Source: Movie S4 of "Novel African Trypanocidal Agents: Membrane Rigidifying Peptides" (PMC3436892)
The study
The authors add small hydrophobic peptides (SHP) and sequence variants of them to African trypanosomes, and test how peptide charge and sequence relate to effects on the plasma membrane, cell motility and survival.

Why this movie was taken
It is one of a set of example movies used to illustrate how motility was scored; the others show an untreated cell and cells about 30 s after a peptide was added. Here live bloodstream-form Trypanosoma brucei brucei were given 40 µM SHP-3ΔR, a version of SHP-3 in which the leucine at position -5 from the C-terminus is replaced by arginine, and filmed about 10 min later. Cells were in HMI 9 medium with 10% fetal bovine serum at 37°C. Imaging is DIC (transmitted light, greyscale, no fluorescent marker) at 63× magnification, single panel, 100 frames, with 100 ms acquisition time; the exact frame interval is not stated. No clock or scale bar is printed.

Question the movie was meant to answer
What are the movement and shape of a bloodstream-form trypanosome like about 10 min after this peptide is added?

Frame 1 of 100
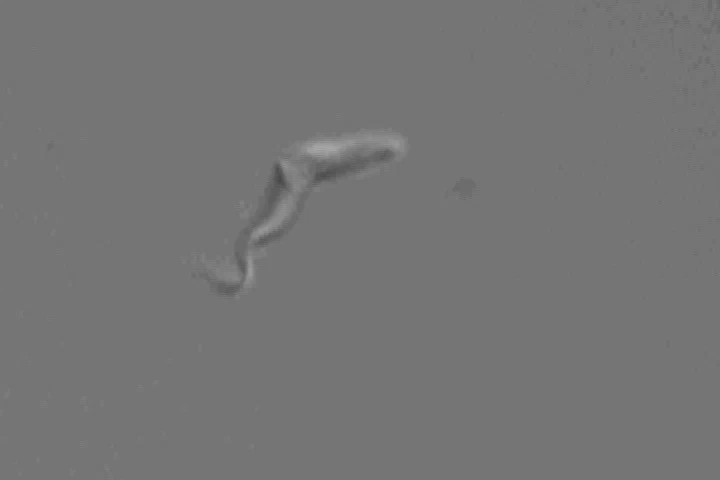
This is a single bloodstream-form trypanosome, a cell whose shape and swimming come from two microtubule systems: a corset beneath the plasma membrane that holds the elongated body, and one flagellum that leaves a pocket near the posterior end and is attached along the body to the anterior tip. In trypanosomes generally, bends start mainly at the flagellar tip and run back toward the base, twisting the flexible body and pulling the cell forward, flagellum first. The beat needs ATP-driven dynein and a membrane that can follow each bend. Small hydrophobic peptides are reported in other work to insert into the plasma membrane and make it more rigid. Replacing a leucine with arginine adds a positive charge, so this cell tests how the modified peptide affects movement and shape after about 10 min.

The cell is still long and tapered, with no obvious swelling or rupture, so its cytoskeleton probably remains intact. The broad, blunt end is probably posterior; the body kinks near its middle and narrows through a twist to a thin, hooked end, probably the anterior flagellum. Those curves fit a flagellar wave, but a stalled cell could hold the same shape, so one frame cannot show whether it is beating.

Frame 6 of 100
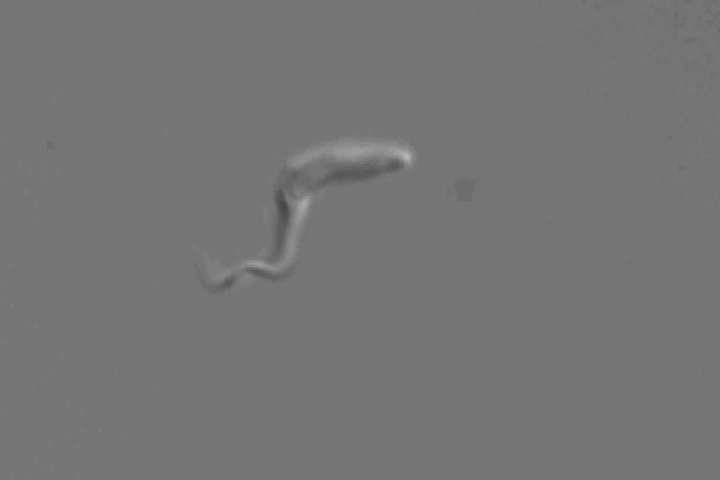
The trypanosome is alive and its flagellum is still bending the body, so dynein is being powered about 10 min after the peptide was added. The shallow curve in the anterior half deepens steadily into a sharp elbow, the thin part beyond it swings from lengthwise to nearly crosswise, and the midbody swings around its kink. The broad posterior half only arches slightly and shifts a little rearward, while the hooked tip stays almost in place, so this bending has not yet produced forward swimming.

The elbow also slides away from the midbody kink toward the free flagellum, by roughly a tenth of the body length in five frames. That is a first hint of a bend running from base to tip, against the usual direction, although a slowly turning, helically bent cell could look similar. The bend grows smoothly from frame to frame. If each frame spans about 100 ms, that is slow: forward-swimming bloodstream forms beat at about 18 Hz (PMC3499580). A stiffened membrane could resist each bend, but low ATP could also explain it, and nothing in view tells these apart. The body stays tapered, with no swelling.

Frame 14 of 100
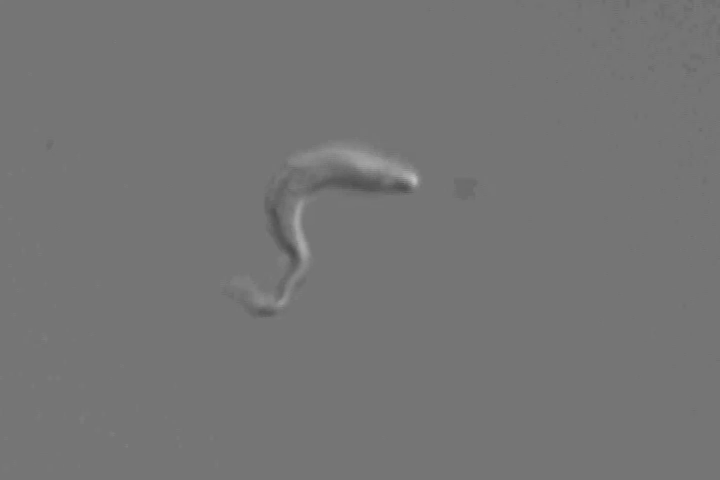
The flagellum is still driving bends, and they now travel more clearly from base to tip, the reverse of the usual forward beat. A new kink forms in the midbody and moves step by step toward the thin anterior end. The older elbow moves the same way ahead of it, by about a sixth of the body length, while the corner nearest the posterior half keeps its place, about a third of the way along the cell. A shorter, blurred stretch of flagellum is left beyond the elbow, probably also swinging out of focus. In other trypanosome work base-to-tip waves stall or reverse swimming (PMC4752354). This one gives little propulsion: the posterior end dips and shifts only slightly rearward. Slow rotation of a helically twisted body could mimic the bend travel, so the reversal is tentative.

The posterior half curves from a shallow arch into a comma, so the membrane and microtubule corset can still flex, even if stiffer than normal. Less than one full wave passes in eight frames, which keeps the beat slow if frames are about 100 ms apart. The cell shows no swelling.

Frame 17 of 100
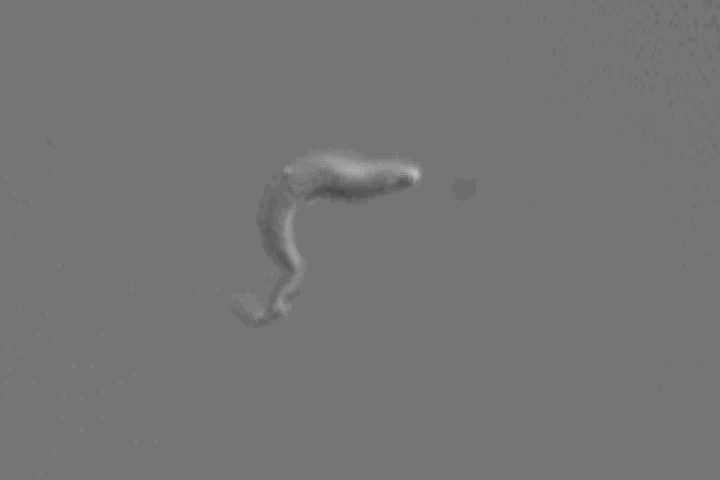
The flagellum is still powered, but over these three frames it mainly unbends and twists the cell without moving it. The posterior half loses its comma-shaped arch: the blunt end lifts, and the body just ahead of it takes on a slight opposite curve, with a low belly behind the shoulder. The corset and membrane therefore still let the thickest part of the cell bend both ways. The flagellar pocket end is hardly displaced, so this is probably passive recoil or a roll of the curved body rather than thrust.

The midbody kink and distal elbow shift only slightly toward the anterior, and the whole thin part moves with them, so the support for base-to-tip wave travel is weaker here. At the elbow a small bright knot appears where the flagellum seems to turn out of the focal plane, which favours some axial twisting. The belly is better explained by changing curvature than by swelling, as the body is not clearly wider.

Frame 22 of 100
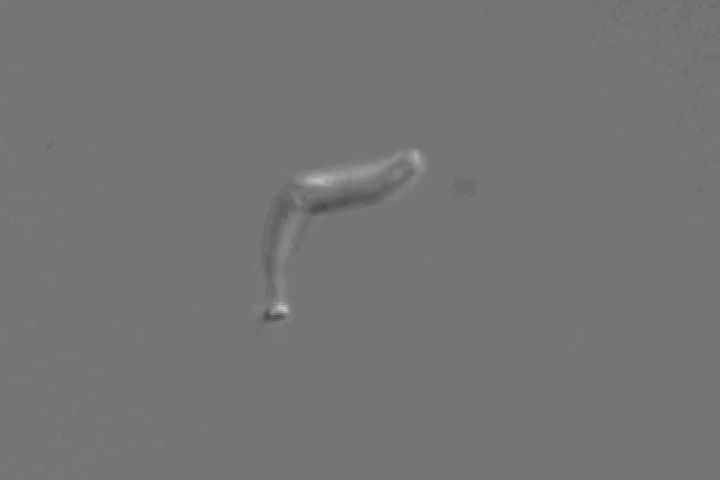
The trypanosome is probably rolling about its long axis as the flagellum keeps working, but it still does not swim. The distal elbow flattens as it nears the anterior end, leaving the thin half almost straight, while the free flagellum beyond it foreshortens to a compact, high-contrast knot, as expected if it now points along the viewing axis. These changes occur together and the knot hardly moves, so a turning, helically bent cell explains them better than shortening of the flagellum. A bend passing from base to tip remains possible, because the posterior hump also shifts toward the midbody.

The posterior half straightens, then its blunt end curves up the other way, so the corset and membrane still yield. An oval structure becomes clearer near that end, perhaps the flagellar pocket or a vacuole turned into view. The midbody bend persists near a right angle, suggesting locally stiff or strongly held curvature. The body becomes more evenly cylindrical but is not clearly swollen.

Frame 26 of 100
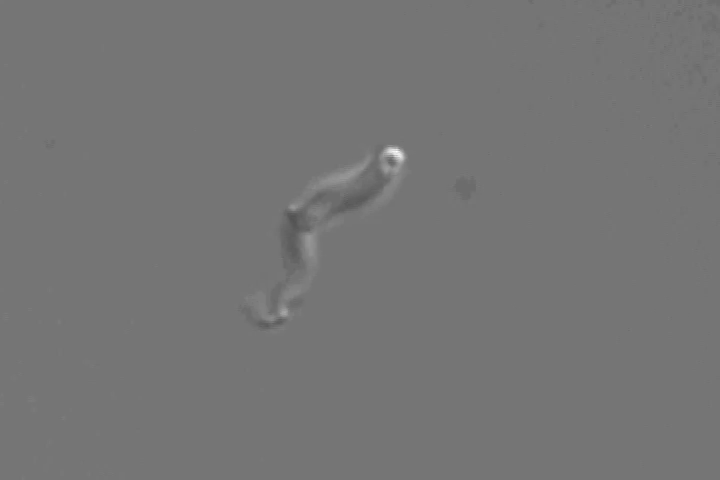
The flagellum is still bending the trypanosome in three dimensions, so the beat continues but gives no clear swimming. The posterior half tips increasingly along the viewing axis: it looks shorter, and its blunt end turns into a bright ring around a dark centre. That ring is more likely the tapered end seen nearly end-on than a vacuole or local swelling. Meanwhile the free flagellum swings back out of its compact knot into a hook, with a faint blur beyond it that is probably flagellum moving out of focus, and the thin half gains a new curve just behind it. The hook's base stays almost in place while the rest of the body is drawn slightly toward it, perhaps because the anterior end is held.

The midbody bend opens beyond a right angle, which weakens my earlier suggestion that this region is locally stiff. It also shifts anteriorly, but tilting could produce that, so wave direction remains unresolved. A pale oval beside the bend may be the nucleus or a vacuole coming into view.

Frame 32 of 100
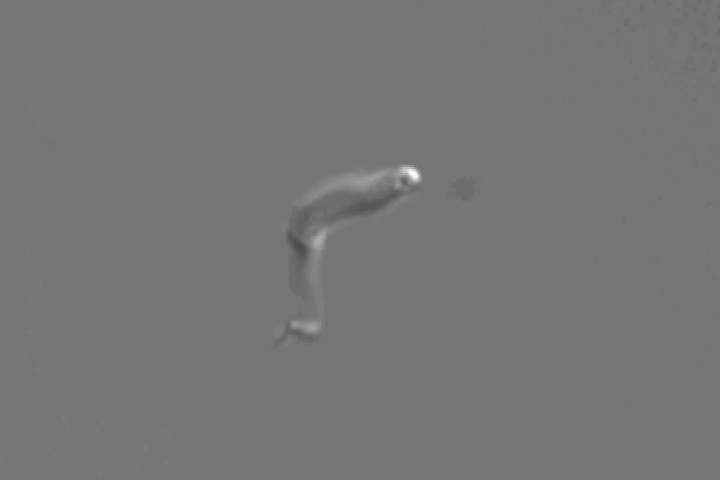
The flagellum sends another bend out toward its free tip, the clearest sign so far of a base-to-tip wave. The curve behind the hook moves along the thin anterior half and sharpens into an elbow near its end, while the stretch behind it straightens. The tip meanwhile loses its upward curl and swings the opposite way. The elbow travels much farther than the midbody bend beside it, which favours true propagation over simple rotation, though some rolling probably continues.

The wave propels the cell poorly. The body drifts modestly sideways and the blunt end slips slightly rearward, with no flagellum-first progress. The midbody bend tightens toward a right angle, and a crease crosses it, possibly the attached flagellum or a fold. The posterior half arches smoothly, so its corset remains flexible. The ring becomes a bright cap but keeps its dark centre, so a vacuole or an enlarged flagellar pocket is harder to dismiss than I suggested.

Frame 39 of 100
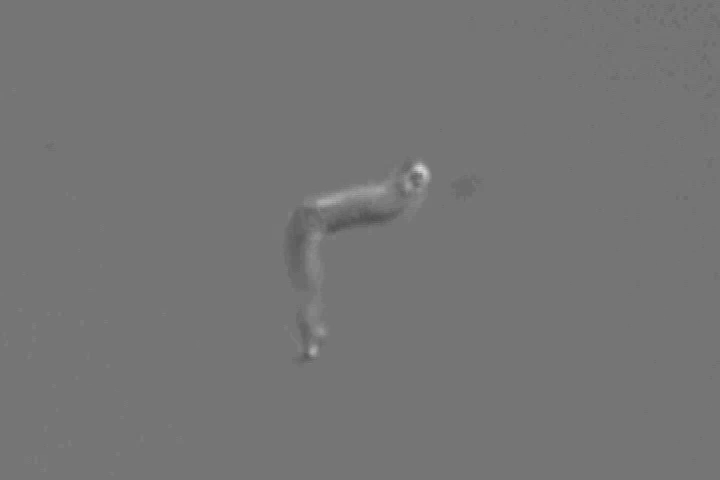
The flagellum finishes one bend and the trypanosome returns to a posture much like that in frame 22: the thin half nearly straight, the free flagellum foreshortened, a right-angled midbody and an upturned blunt end. If this is a repeating cycle, it takes about 17 frames, or roughly 1.7 s at 100 ms per frame, which fits a regular but very slow beat or slow body roll. The distal elbow first rounds, then quickly unfolds so that the tip lines up with the thin half as two bright spots, as expected if the wave runs off the flagellar end, though axial roll may contribute.

Meanwhile the posterior arch straightens and its corner sharpens closer to the blunt end, as the midbody crease slides anteriorly and fades. These opposite shifts suggest the body is rolling and make simple base-to-tip propagation less certain there. The cell gains no forward ground. The dark-centred ring persists as the end turns upward, so a dilated pocket or vacuole remains possible, as does an end-on view.

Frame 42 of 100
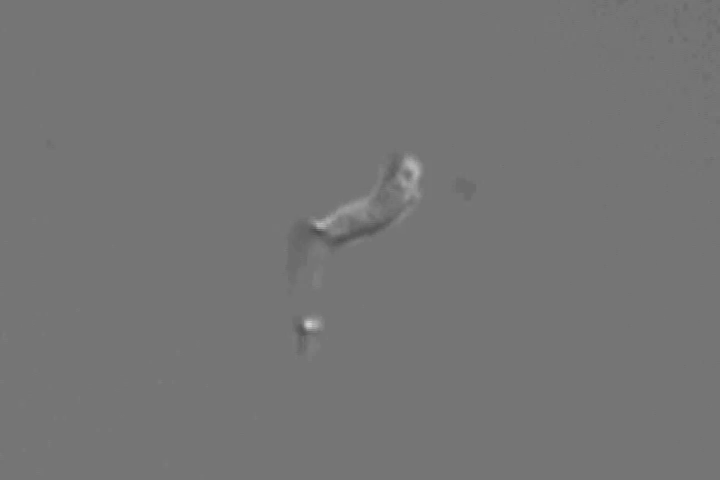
The flagellum is still bending the trypanosome, now largely along the viewing axis. The thin anterior half fades almost completely between the midbody and the free flagellum, most likely because it arches out of focus. The free flagellum's two bright spots give way to one knot with a short tail, probably where it crosses the focal plane. The body has not broken there.

The posterior half pivots and curves smoothly upward at its blunt end, while the midbody bend sharpens and shifts slightly toward the anterior. A base-to-tip bend or axial roll could produce this, and neither carries the cell forward. The upturned end now lies more side-on, yet keeps its dark-centred ring, so a real structure such as a dilated flagellar pocket or vacuole becomes more likely than the end-on view I favoured earlier. The posture does not clearly repeat what followed frame 22, so my 17-frame beat period is less secure.

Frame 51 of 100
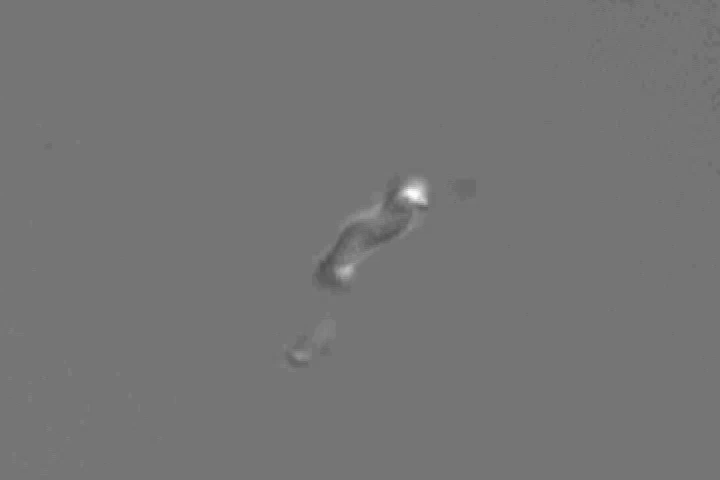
The flagellum still bends and rolls the trypanosome, and for the first time the cell may be edging forward. The blunt posterior end, the midbody and the free flagellum all shift gradually the same way, flagellum first, by a small fraction of the body length. Unbending and tilt could give part of this, so it is weak propulsion at best.

The midbody's right angle opens as the posterior half swings into line with the free flagellum. A shallow S-curve then forms in that half, with a pale ridge slanting along it, perhaps the attached flagellum turned into view by axial rolling. The corset and membrane remain pliable there. The free flagellum unfolds from its compact knot into a curved hook, while the thin stretch behind it stays mostly out of focus.

The posterior ring loses its dark centre and becomes a solid bright cap, so I was too confident in favouring a dilated pocket or vacuole; a tilting end again explains it well.

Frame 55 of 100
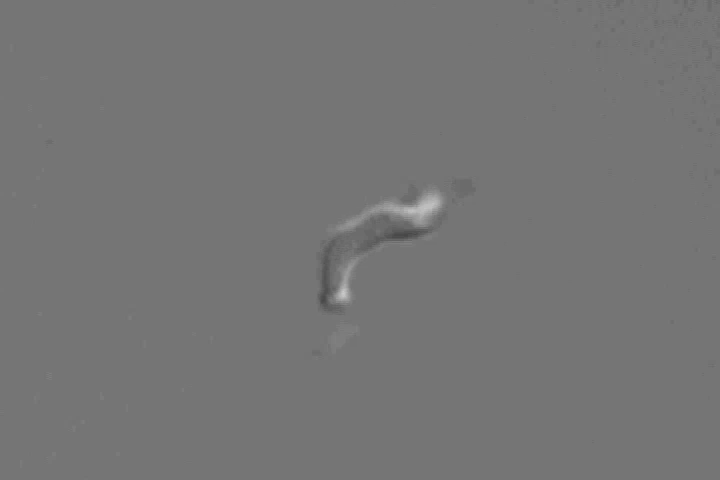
The trypanosome keeps bending and rolling, but it does not build on the slight advance I suggested at frame 51. The blunt posterior end now slips rearward while the midbody end pushes toward the flagellum, so more of the posterior half lies in the focal plane and looks longer. That fits a cell levelling out and unbending, and the earlier shift was probably mostly tilt as well.

The shallow S-curve gives way to a smooth arch that tightens behind the midbody, and the slanting ridge merges into the cell margin, as expected if axial roll carries it to the edge. The corset still lets the thickest part bend. The bright cap spreads into an ordinary, slightly upturned tapered end, which further weakens the vacuole idea. The free flagellum's hook fades within about one frame, so it has probably swung out of focus; its beat cannot be followed here. There is no clear swelling.

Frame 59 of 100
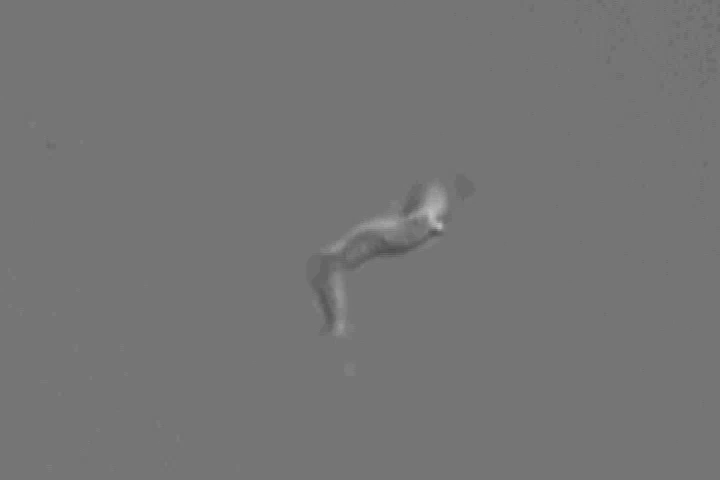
The flagellum is still bending and rolling the trypanosome, without evident forward swimming. The smooth arch behind the midbody gathers into a sharper, creased elbow that shifts step by step toward the anterior, while the posterior half straightens. This could be a base-to-tip bend. But the thin half also comes into focus over a greater length while the posterior end stays nearly in place, so the cell is probably levelling out too, and wave direction remains tentative. The free flagellum's faint image swings into line with the thin half and shrinks to a spot, so most of it is still out of focus.

At the posterior end, the bright cap blurs as a small sharp point and a pale oval emerge beside it. Axial rolling could bring the tapered tip and flagellar pocket into view, but a vacuole is possible again, so I discounted it too strongly at frame 55. The thickest part has not clearly swollen.

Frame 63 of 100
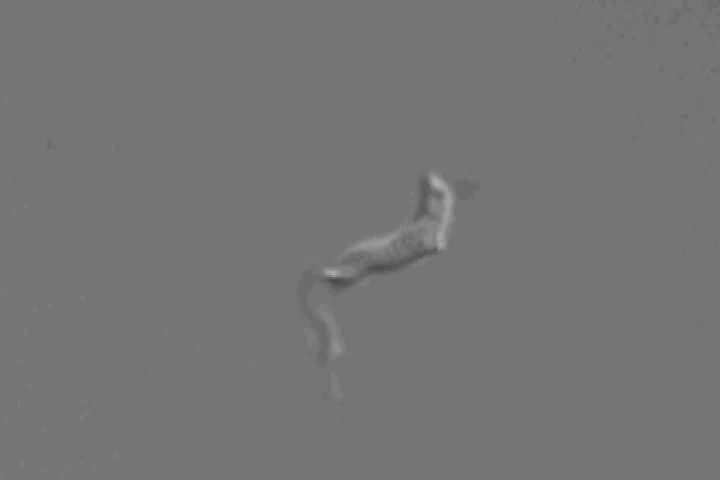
The flagellum puts a fresh S-shaped bend into the thin anterior half while the trypanosome keeps tilting and rolling, still without clear swimming. That half was nearly straight and now curves both ways, and a faint stretch of free flagellum comes into focus beyond it. The thick middle section moves steadily toward the free flagellum, but the posterior tip does not follow, so the cell is probably levelling and extending in view rather than advancing.

The sharp point I took for the posterior tip at frame 59 is better read as the corner of a bend, because a tapered segment comes into focus beyond it. A bright ridge along that segment could be the attached flagellum or a fold. The pale oval gives way to granular cytoplasm, which weakens the vacuole idea. The corset now holds sharp bends at both ends of the thick section, and neither clearly travels along the body, so wave direction stays unresolved. There is still no clear swelling.

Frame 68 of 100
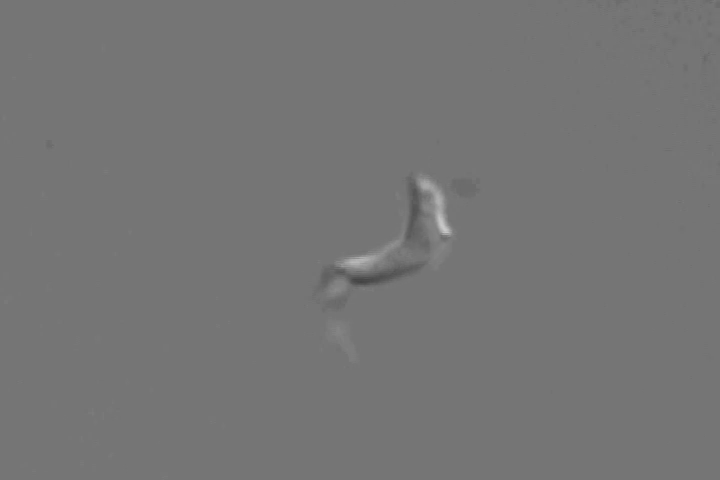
The flagellum is still reshaping the trypanosome, but the cell is now tilting and rolling out of the focal plane rather than swimming. The thin half's S-curve fades first, then the free flagellum dims and draws toward the body, most likely because both swing out of focus. The front of the thick section pulls slightly back while the posterior tip stays nearly in place, reversing the extension at frame 63, which supports tilt over real advance then.

The sharp posterior corner rounds off, and the inside of that bend shifts toward the midbody, lengthening the upturned posterior segment. This could be a bend moving from base to tip, but axial roll would look similar. The bright ridge seems to roll to the outer margin, where its visible end now projects as a small point. It may be attached flagellum leaving focus, or a fold; a short new flagellum is also possible if the cell is preparing to divide. The posterior corset still bends, without clear swelling.

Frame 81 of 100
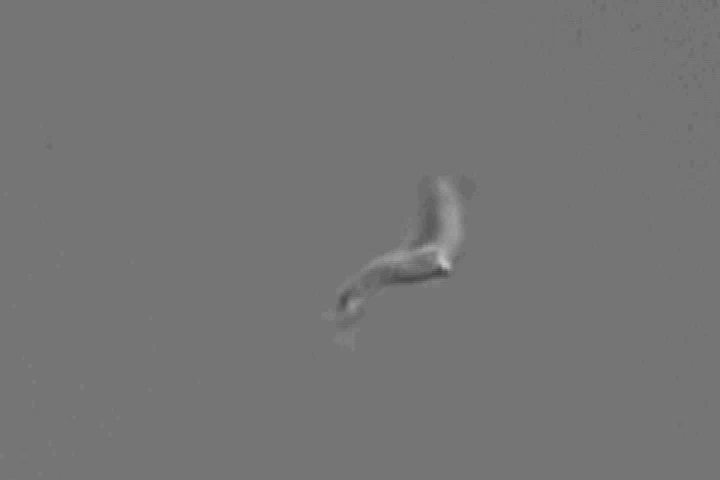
The flagellum passes a bend along the trypanosome toward its anterior end, adding support for base-to-tip beating, but the cell still does not swim. The thick section starts as one smooth arc; an opposite curve then appears near its posterior end and spreads forward, squeezing the old arc toward the front until the whole section arches the other way. Axial roll also contributes, but that ordered spread is hard to get from roll alone. The reversal takes roughly ten frames, about a second if frames are 100 ms apart, so the beat stays slow and the corset pliable.

The upturned segment swings out of focus while the small bright point slides along the outer margin to the rear of the thick section, ending clearly farther from the posterior tip than it started. A point that changes its distance from the tip is more likely a fold, or the attached flagellum crossing the cell's edge, than a fixed structure; tilt changes apparent distances, so a second posterior end of a dividing cell is unlikely but not excluded. A pale oval beside it comes and goes, so a pocket, nucleus or vacuole remains unresolved. There is no clear swelling.

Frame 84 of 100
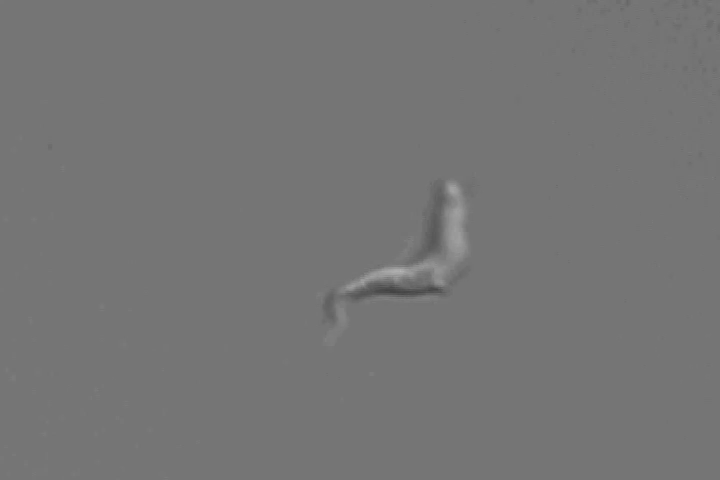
The flagellum carries the bend onward into the thin anterior part, while the trypanosome tips back toward the focal plane without swimming. The front of the thick section, a gentle downward slope at first, straightens and narrows to a point. The turn into the thin part becomes a sharp elbow slightly farther forward, and a faint tail of flagellum comes into focus beyond it. This is the continuation expected of the base-to-tip bend seen by frame 81, although levelling of the cell could also sharpen the elbow.

The upturned segment gains contrast up to its tip and appears longer as the thick section swings away from that nearly fixed end. The bright point at the corner fades, and the outer margins of the two parts begin to join. That favours one folded body over the separate posterior end I raised at frame 81, though a dividing cell is not excluded. The corset still holds a sharp, almost right-angled bend there, with no clear swelling.

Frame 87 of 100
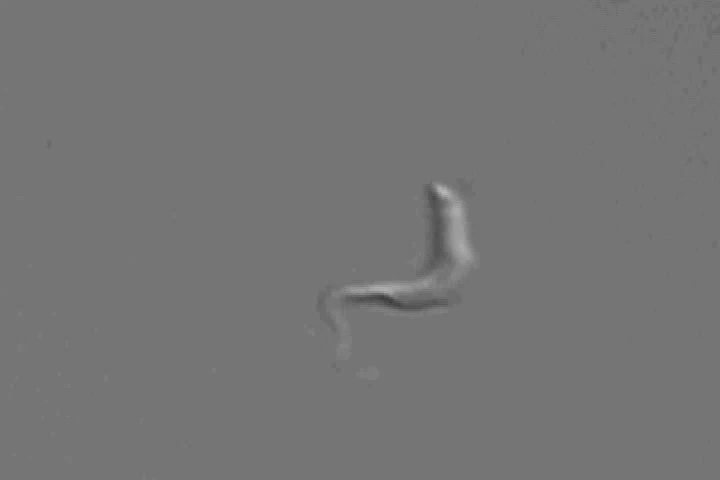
The flagellum keeps swinging its free anterior part and bending the thick section, but the trypanosome still makes no net headway. The free flagellum comes into view over a greater length and its far end sweeps back beneath the body, while the elbow at its base hardly moves. A faint patch beyond it may be more flagellum nearing focus, though debris is possible.

The front of the thick section flattens, and a belly with a sharp step deepens along its outer margin. The step stays almost in place, so it adds no support for base-to-tip travel; axial roll bringing the attached flagellum or a fold to the edge is as likely. The posterior tip hooks toward the anterior side, showing that the corset still yields there.

The bright corner point disappears and the upturned segment runs more smoothly into the thick section, strengthening the single folded body reading over a dividing cell. A new blunt corner starts on the outer margin of the upturned segment, nearer the posterior tip than the lost point, so such corners form and vanish as the body turns. The belly looks like curvature or roll rather than swelling.

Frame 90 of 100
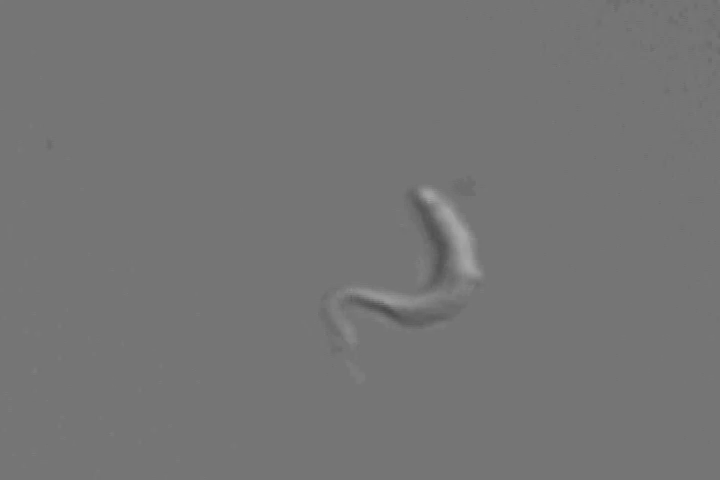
The flagellum and body are still bending, but the trypanosome only changes posture. Over these frames the thick section sags into a deeper curve, and the posterior segment leans toward the anterior side, turning the angular body into a smoother arc. The sharp step on the belly softens into this curve, while the deepest point barely moves along the body and the elbow at the base of the free flagellum stays nearly fixed. That is a bend growing in place, or a curved cell rolling, and adds nothing for base-to-tip travel. The corset clearly still yields.

The faint patch beyond the free flagellum drifts into line and nearly joins it, so it is most likely the distal flagellum coming into focus rather than debris. The belly's outer margin now runs almost continuously into the posterior segment, again favouring one folded body. The new corner on the outer margin of the posterior segment sharpens into a small bright point and moves away from the posterior tip, as the earlier point did; it is probably a fold or the attached flagellum turning into profile. There is no clear swelling.

